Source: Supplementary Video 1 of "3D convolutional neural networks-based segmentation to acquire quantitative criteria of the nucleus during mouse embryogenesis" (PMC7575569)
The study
The authors develop QCANet, a neural-network program that finds and separately labels each nucleus in 3D fluorescence images of living early embryos, and use its output to measure nuclei over time and compare individual embryos.

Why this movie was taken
It places raw images next to QCANet output for the 11 mouse embryos (ICR strain, no experimental treatment described) of the training and cross-validation dataset, imaged live by 3D confocal microscopy from the pronuclear stage. Nuclei are labelled with mRFP1 fused to histone H2B, which marks chromatin. Polar bodies can also carry the label; they were left out of the hand-drawn training annotation. Layout: Emb.1 to Emb.11 in two columns; for each, the grey image (left) is the fluorescence and the coloured image (right) is the segmentation, one colour per segmented nuclear region. Each time point is segmented independently, without tracking, so colours need not follow a nucleus through time. The printed clock runs from 0.00 to 3.45 days. Scale bar 10 µm.

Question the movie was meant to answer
How do the segmented regions compare with the fluorescent nuclei in each embryo over time, and how do the embryos differ?

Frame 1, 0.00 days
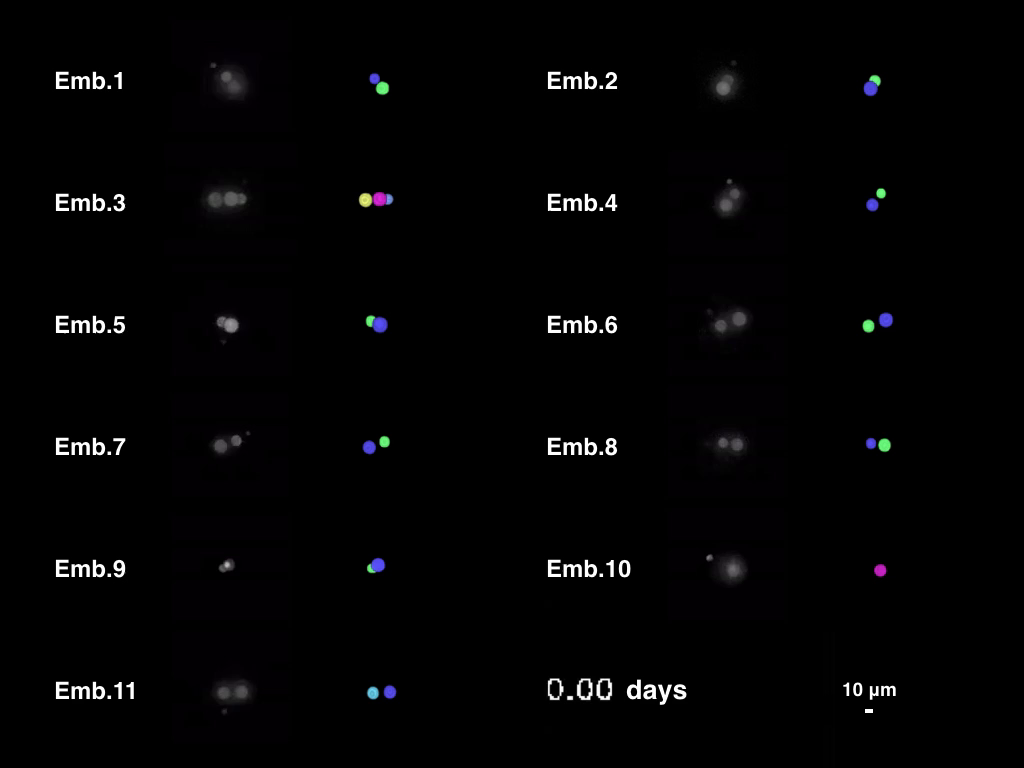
Each embryo is a fertilised mouse egg in which the maternal and paternal genomes still lie in separate pronuclei. H2B-mRFP1 joins nucleosomes, so it reports where chromatin is, while the cytoplasm and membranes stay largely unseen. Normally the pronuclei replicate their DNA and come together, their envelopes break down, and the chromosomes share the first mitotic spindle. Slow, transcription-dependent cleavages then divide the egg without growth, leading toward a blastocyst in about three to four days. The experiment tests whether QCANet can count and separate nuclei as they multiply, shrink and crowd, and whether embryos keep different schedules.

Most embryos now hold two round, smooth pronuclei, each matched by its own region. In several, such as Emb.4 and Emb.6, one is clearly larger; in mouse zygotes that is usually the paternal one, though this label cannot prove parentage. Faint haloes probably include unincorporated cytoplasmic histone. Small outlying spots, as in Emb.4, Emb.7 and Emb.10, are probably polar bodies and are left unsegmented. Emb.3 has a third, smaller body segmented beside its pronuclei, perhaps an extra pronucleus or a polar body. Emb.10 has only one region, so its pronuclei may overlap, have merged labels, or be entering mitosis.

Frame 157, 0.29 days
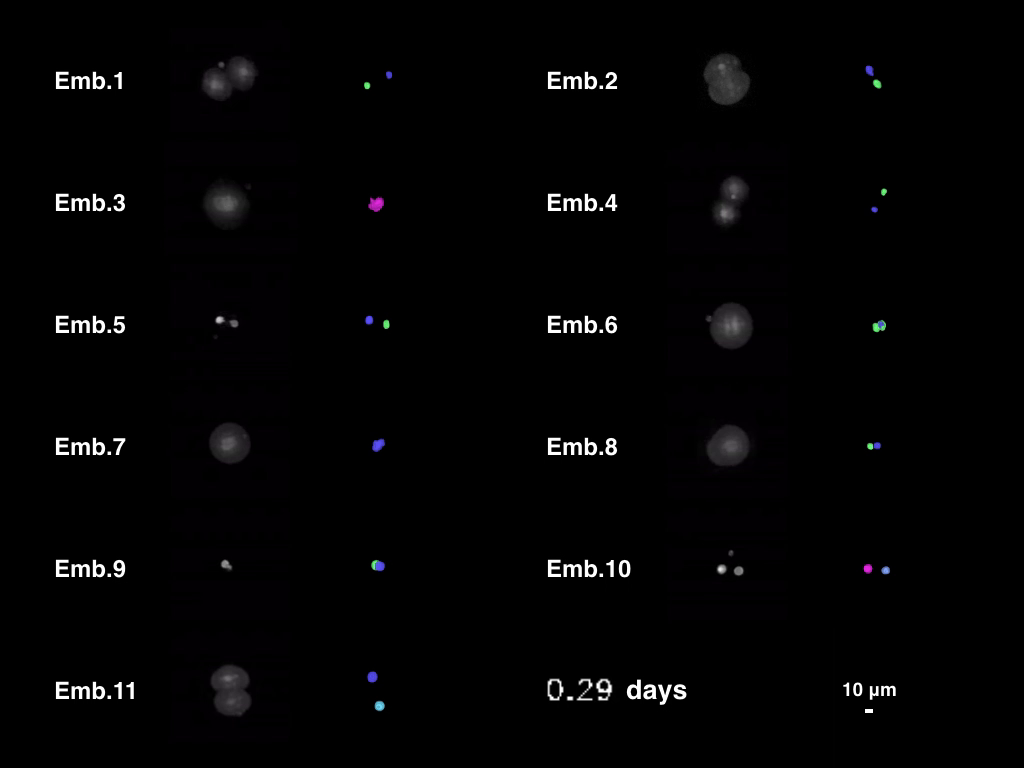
The embryos are passing through the first mitosis, each on its own schedule. Before it, pronuclei drew together, clearly in Emb.6 and Emb.11, a movement that in mouse zygotes depends on actin and microtubules. When the envelopes broke down, unincorporated H2B-mRFP1 that had been held in the pronuclei probably spread through the egg, which explains the whole-cell glow.

Emb.5 and Emb.9 already hold two compact nuclei, Emb.1, 2, 4 and 11 are splitting, Emb.7 and Emb.8 hold a condensed mass, and Emb.3 has only just lost its envelopes. Emb.6 shows two parallel plates about ten minutes after breakdown, too soon for anaphase. They are probably the parental chromosome sets, since rodent zygotes build two separate spindles around them (PMC8563290).

Emb.10 lost its envelopes first, near 0.17 days, and divided by 0.26, so it was not in mitosis at the start. A strand of chromatin trails between its separating daughters, probably lagging chromosomes. Its polar body was segmented for about two and a half hours. Emb.3's third body is joining the chromatin mass while a fainter outlying spot, probably a polar body, stays apart, favouring an extra pronucleus.

The paired panels are not simultaneous: regions condense well before the fluorescence in Emb.3 but after it in Emb.4 and Emb.10.

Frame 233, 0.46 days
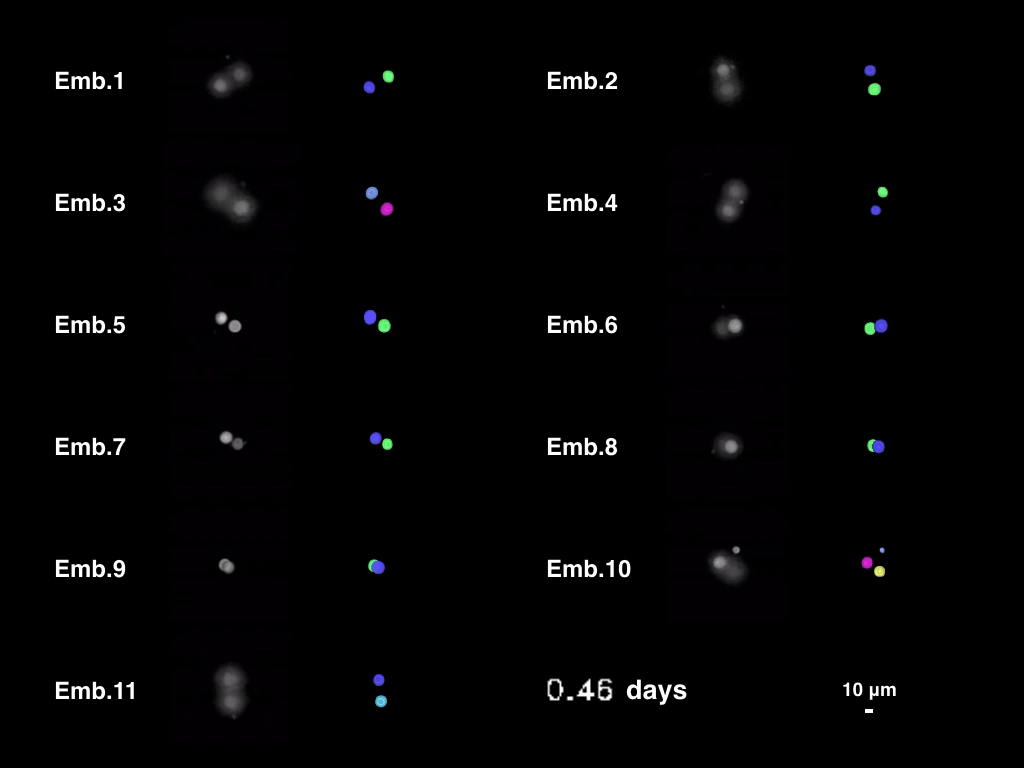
Every embryo now has two rounded nuclei and is settling into interphase of the second cell cycle. Emb.7 and Emb.8 separated their chromatin soon after 0.31 days, and the last eggs, Emb.3 and Emb.6, followed around 0.32–0.38. Emb.3 has only two nuclei, so its earlier third body left no separate nucleus. Emb.6's two plates merged into a single mass for about an hour before that mass split, as expected if two parental chromosome sets first came together on one metaphase plate.

The daughter nuclei swell and become rounder, clearly in Emb.1, 2 and 5, as expected when envelopes re-form, import proteins and let chromatin decondense. Sister nuclei also draw closer in Emb.4, 7 and 11, probably by recentring as the blastomeres press together. No second mitosis appears, which fits the long mouse two-cell stage, when major embryonic transcription normally begins.

Emb.10's polar body is now persistently segmented, giving three regions for two nuclei; its returning haze may reflect display scaling.

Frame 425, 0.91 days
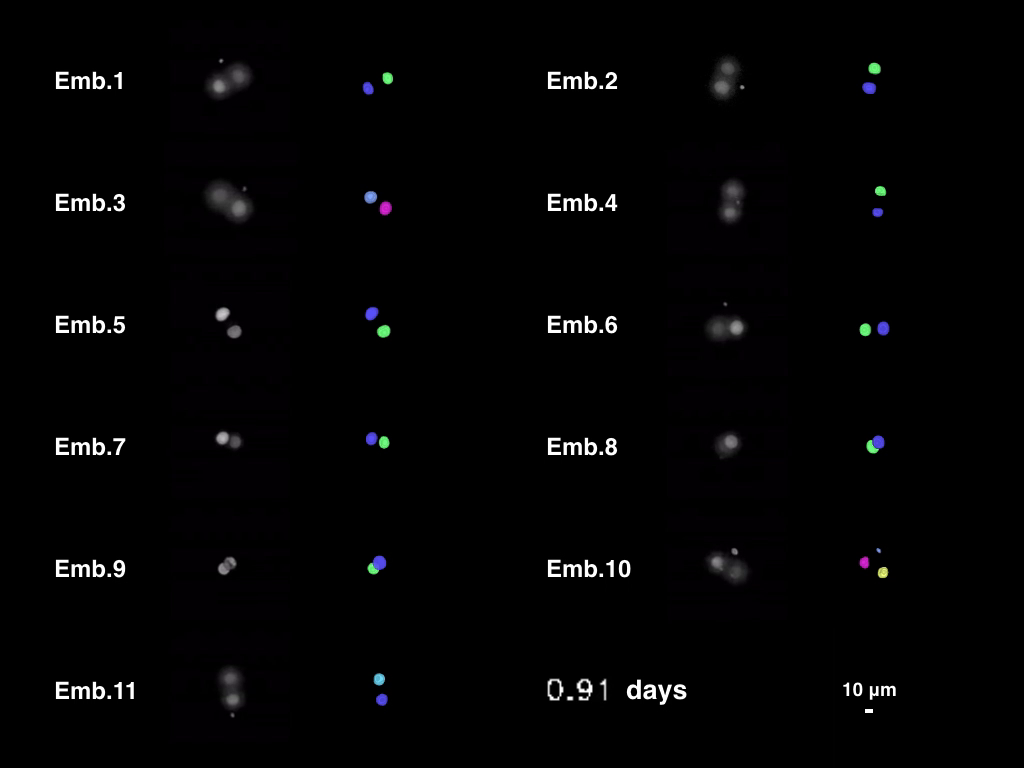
All eleven embryos stay in the long second interphase: each keeps two nuclei, and none shows condensed chromosomes or a second division. Even Emb.10, the first to divide, has now spent roughly 17 hours as a two-cell embryo. Other work on mouse embryos shows DNA replication finishing early in this stage, followed by a long G2 with major genome activation, so these nuclei are probably in G2. H2B-mRFP1 does not report replication or transcription.

The sister nuclei are not fixed in place. They move apart in Emb.5 and Emb.6, and the overlapping pair in Emb.9 becomes easier to distinguish, through nuclear drift, blastomere shifting or rotation of the embryo. Several nuclei, clearly in Emb.5, change from round to oval, perhaps from cytoskeletal forces or changed viewing angle.

Emb.11's cytoplasmic haze vanishes at 0.77 days and returns by 0.84 without any nuclear change, strengthening the display-scaling explanation. Emb.10 still gives three regions because its polar body remains segmented.

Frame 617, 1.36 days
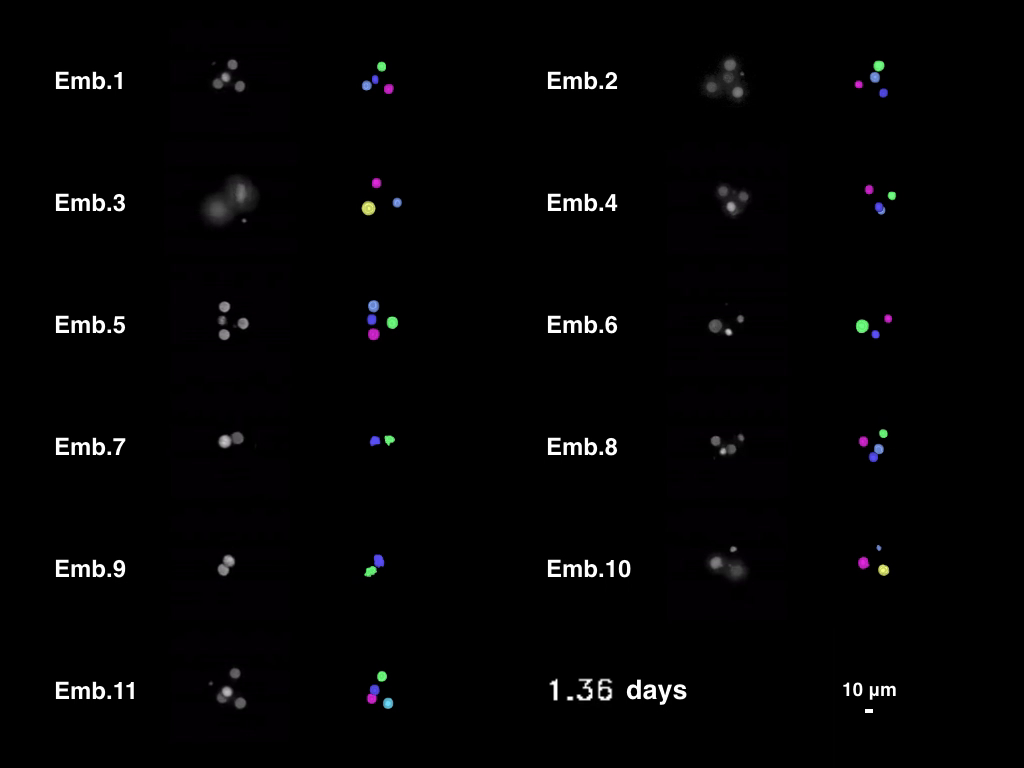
The embryos are leaving their long G2 and entering the second mitosis, with neither embryos nor sister blastomeres in step. Emb.5 goes first: by 1.21 days one sister nucleus has split while the other remains whole, and by 1.30 it has four. Emb.1, 2, 4, 8 and 11 now also have four. Emb.1's sisters condense together, whereas Emb.2, Emb.5, Emb.8 and Emb.11 divide theirs one to two hours or more apart. Emb.6 is caught between, with one large undivided nucleus beside two small, bright daughters, and only one of Emb.3's blastomeres is dividing. Such lags fit blastomeres running separate cell-cycle clocks.

Newborn nuclei start small and compact, then swell, clearest in Emb.5 as its chromatin presumably decondenses. Emb.3's fluorescence shows a metaphase plate while two separated regions are labelled, and Emb.7 and Emb.9 have ragged regions over smooth nuclei. This is the display offset again: in these embryos the regions run ahead of the fluorescence, by roughly 20 minutes to an hour.

Emb.10, first to divide, remains two-celled after roughly 27 hours, so its second cycle is delayed or perhaps arrested. Small bright bodies lie beside its nuclei, perhaps micronuclei left by its untidy first anaphase. Its third region remains the polar body.

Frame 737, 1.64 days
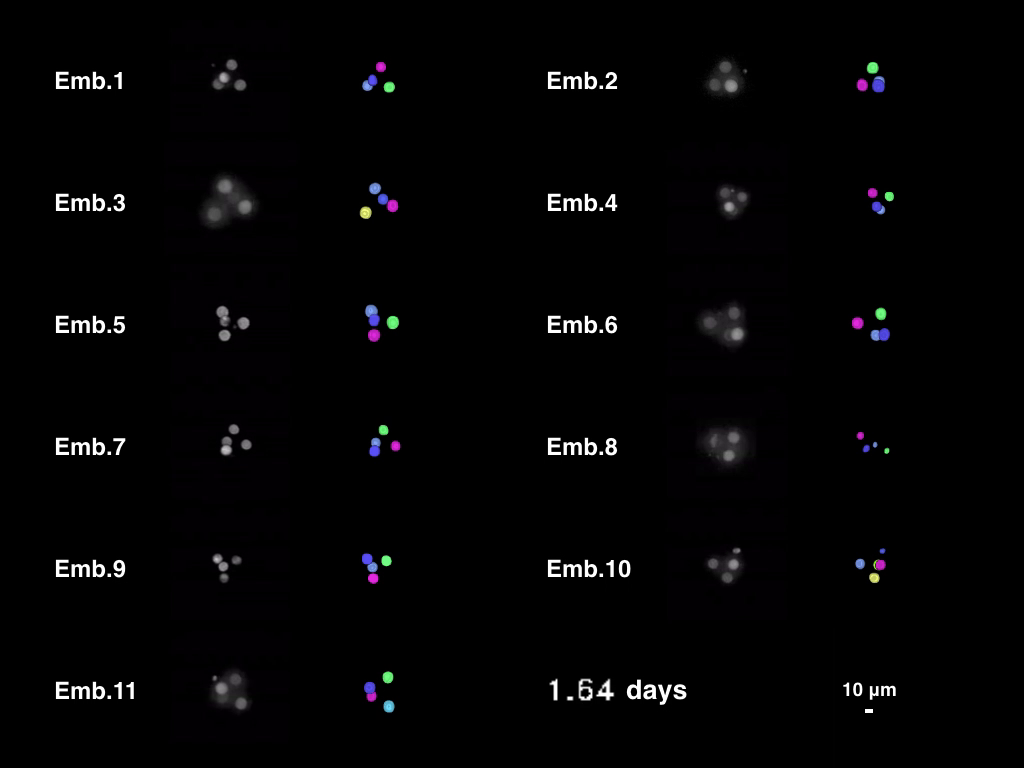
All eleven embryos have now reached the four-nucleus stage, and the late blastomeres divided on their own clocks. Both blastomeres of Emb.7 divided nearly together, as did those of Emb.9, giving four nuclei by about 1.43 days. Emb.10's blastomeres divided about an hour apart, at about 1.41 and 1.45 days: its second cycle was delayed, not arrested, and its fifth region is the polar body. Emb.6's lagging blastomere was still undivided at 1.46 and split near 1.49, about three hours behind its sister.

In Emb.6 and Emb.10 the dividing cell glowed throughout while its sister kept a sharp nucleus. Display scaling cannot explain that difference, so it supports envelope breakdown releasing unincorporated H2B.

Newborn nuclei, notably in Emb.7 and Emb.9, then swelled into interphase. Emb.8 is already starting its third cleavage: one nucleus condenses and lines up as a metaphase plate at 1.64 days, while the others look round. Its regions, about half an hour ahead of the fluorescence, show the next step. First one and then a second blastomere gives small daughters, and at this time point only those four are labelled, so two large undivided nuclei are missed.

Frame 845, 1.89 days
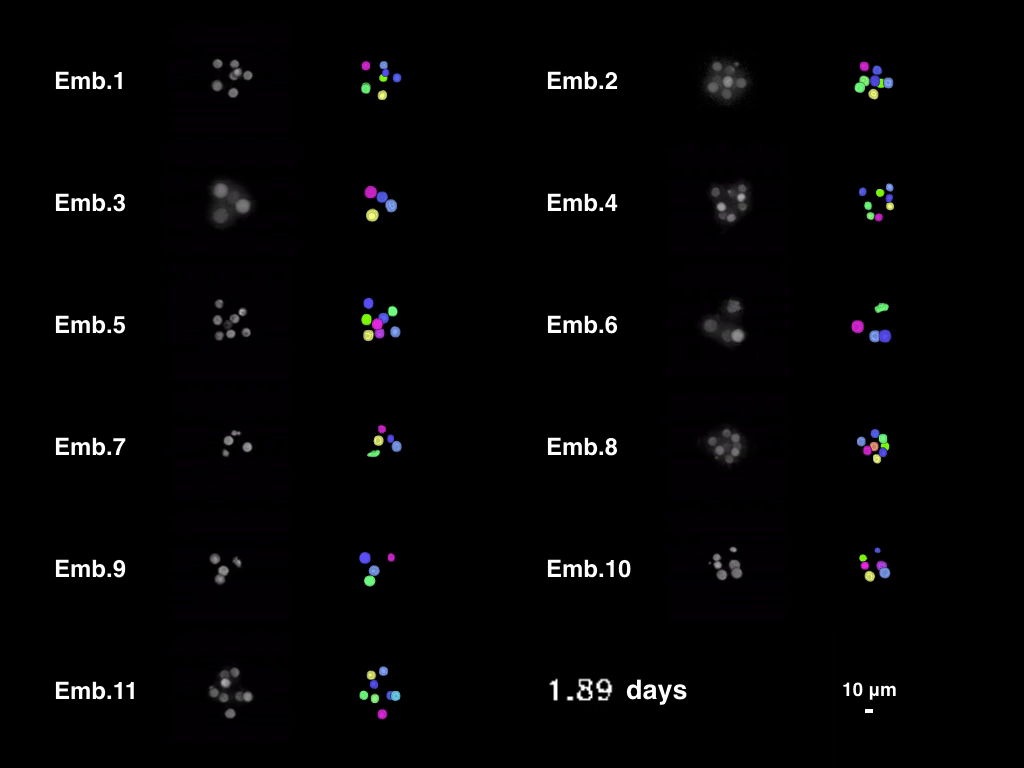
The embryos are passing through the third cleavage, from four to eight cells, after a much shorter interphase than the second. Emb.5 reaches this division about 10–11 hours after its last, and the first blastomere of once-delayed Emb.10 takes a similar time, so its earlier hold-up did not carry over to that cell. Emb.2, 4, 5, 8 and 11 now have about eight nuclei and Emb.1 about seven or eight.

Blastomeres within an embryo vary in synchrony: Emb.4 divides all four within roughly two hours, whereas Emb.8 and Emb.11 spread them over about four. Condensed plates are clear in Emb.2 near 1.70 days and in Emb.5 near 1.72. Emb.7 and Emb.10 have begun dividing, Emb.9 has one plate-like mitotic nucleus, and one Emb.6 nucleus has become irregular, condensing in mitosis. Emb.3 still holds four large interphase nuclei. The new nuclei remain smaller, as expected when cleavage partitions cytoplasm without growth.

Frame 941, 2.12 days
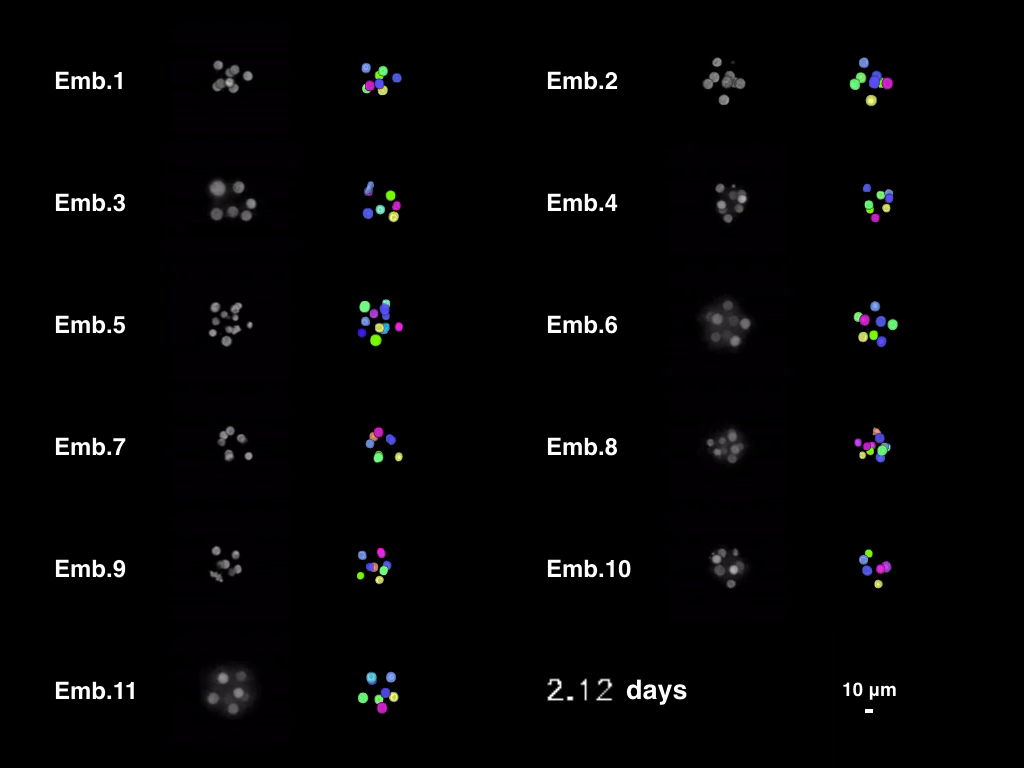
The slow embryos are completing the third cleavage just as the fastest begin the fourth, so the group now spans nearly a full cell cycle. In Emb.5, several of the eight nuclei become ragged and condensed at 2.08 days, and about a dozen regions follow by 2.12, mixing small daughters with large undivided nuclei. Emb.8 started at about 2.05. Both cycles last roughly 10 hours, far shorter than the second.

Emb.6 goes from four nuclei to about eight within three hours, whereas Emb.3's blastomeres divide one after another from about 2.0 days, the last still appearing whole. Emb.9 also divides one cell at a time, from about 1.9 days, and its last blastomere is only now at metaphase. Emb.7 reaches eight nuclei after a second pair of blastomeres divides near 2.05. Emb.10 reaches only six beside its polar body: two of its four blastomeres divided by 1.92, but two large nuclei stay in interphase, so cells within it have very different delays.

Nuclei cluster more closely in Emb.1, perhaps from compaction or rotation; membranes are unlabelled.

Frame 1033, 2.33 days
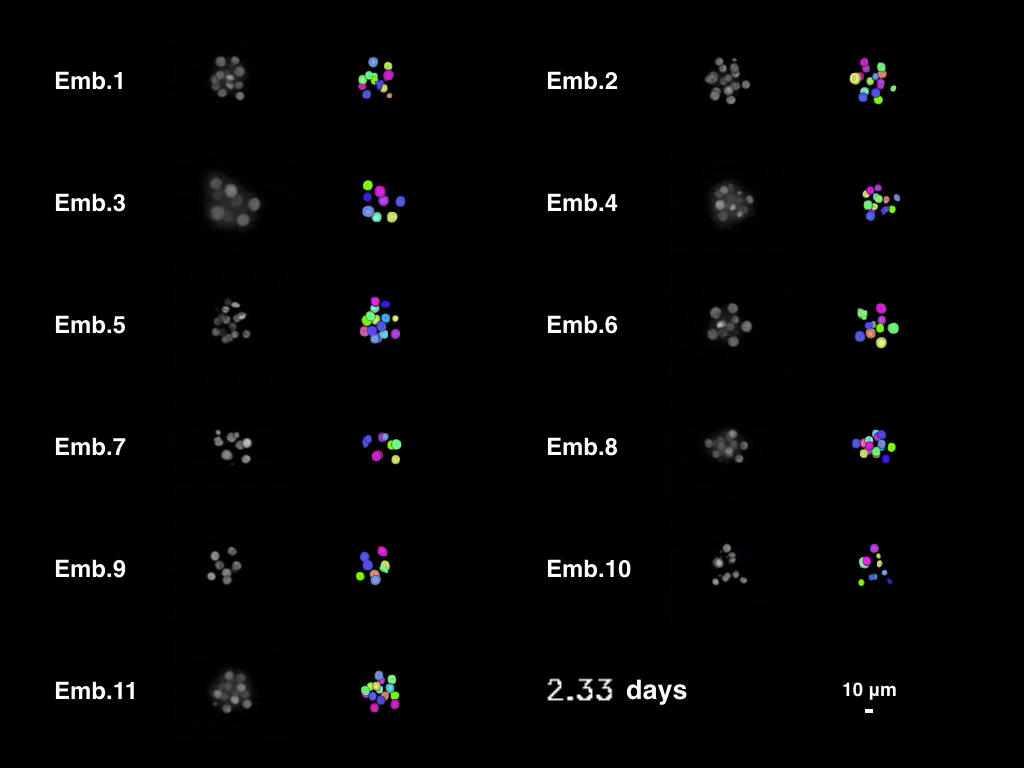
Most embryos are now in the fourth cleavage, from eight toward sixteen cells. Emb.5 finishes most of its round by about 2.19 days and Emb.8 by about 2.2. Emb.11 goes from about eight to the mid-teens largely between 2.19 and 2.28 days, a much tighter burst than its four-hour third cleavage, so synchrony is not a fixed property of an embryo. Emb.1 and Emb.2 divide more gradually, and Emb.4 is mid-round. Emb.6 has divided one blastomere and is condensing another, and Emb.7 is just starting.

In Emb.10 three blastomeres divide nearly together at 2.29–2.32 days, including one of the two that skipped the previous round. Small bright pieces lie between and beside the separating daughters, probably lagging or fragmented chromatin. Its other large nucleus stays undivided.

Emb.3's last four-cell-stage blastomere divides by 2.19 days. Emb.3 and Emb.9 then rest in interphase.

At 2.31–2.33 days one large Emb.5 nucleus condenses into a plate, hours after its neighbours divided, so it is probably a straggler of the fourth round rather than the start of a fifth. In other mouse work, this cleavage starts placing cells inside; these views cannot show that.

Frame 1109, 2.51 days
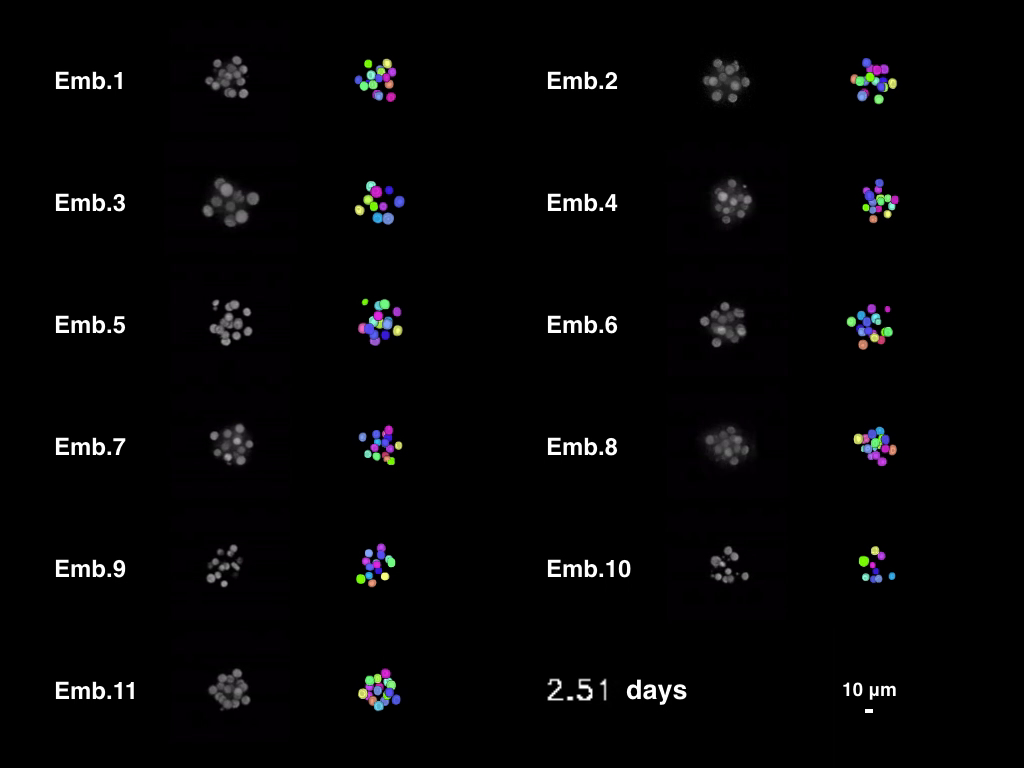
The fourth cleavage is now reaching the slower embryos, while the leaders rest in interphase. Emb.9 divides one or two blastomeres at a time: the first gives daughters near 2.36 days, another forms a plate near 2.40, a third at 2.42–2.44, and the rest follow as plate-like bars, leaving about fourteen small nuclei by 2.51. Its round thus takes over three hours, in sequence, much like its third. Emb.7 divides from eight nuclei at about 2.33 to about fourteen. Its whole-embryo haze from 2.48 may include histone released at envelope breakdown, though display scaling also fits. Emb.6 also reaches the mid-teens.

Emb.3 has begun its own round: one nucleus elongates at 2.44 days and gives two small ones, and another is condensing by 2.51.

Emb.5's late plate resolves into two nuclei, and no fifth mitosis follows.

Emb.10's new nuclei swell, but only about nine or ten regions remain, beside the large nucleus that still has not divided. A small, compact bright body among them keeps its condensed look from about 2.4 days, which is already longer than a normal mitosis here, so it may be a dying nucleus or polar-body chromatin.

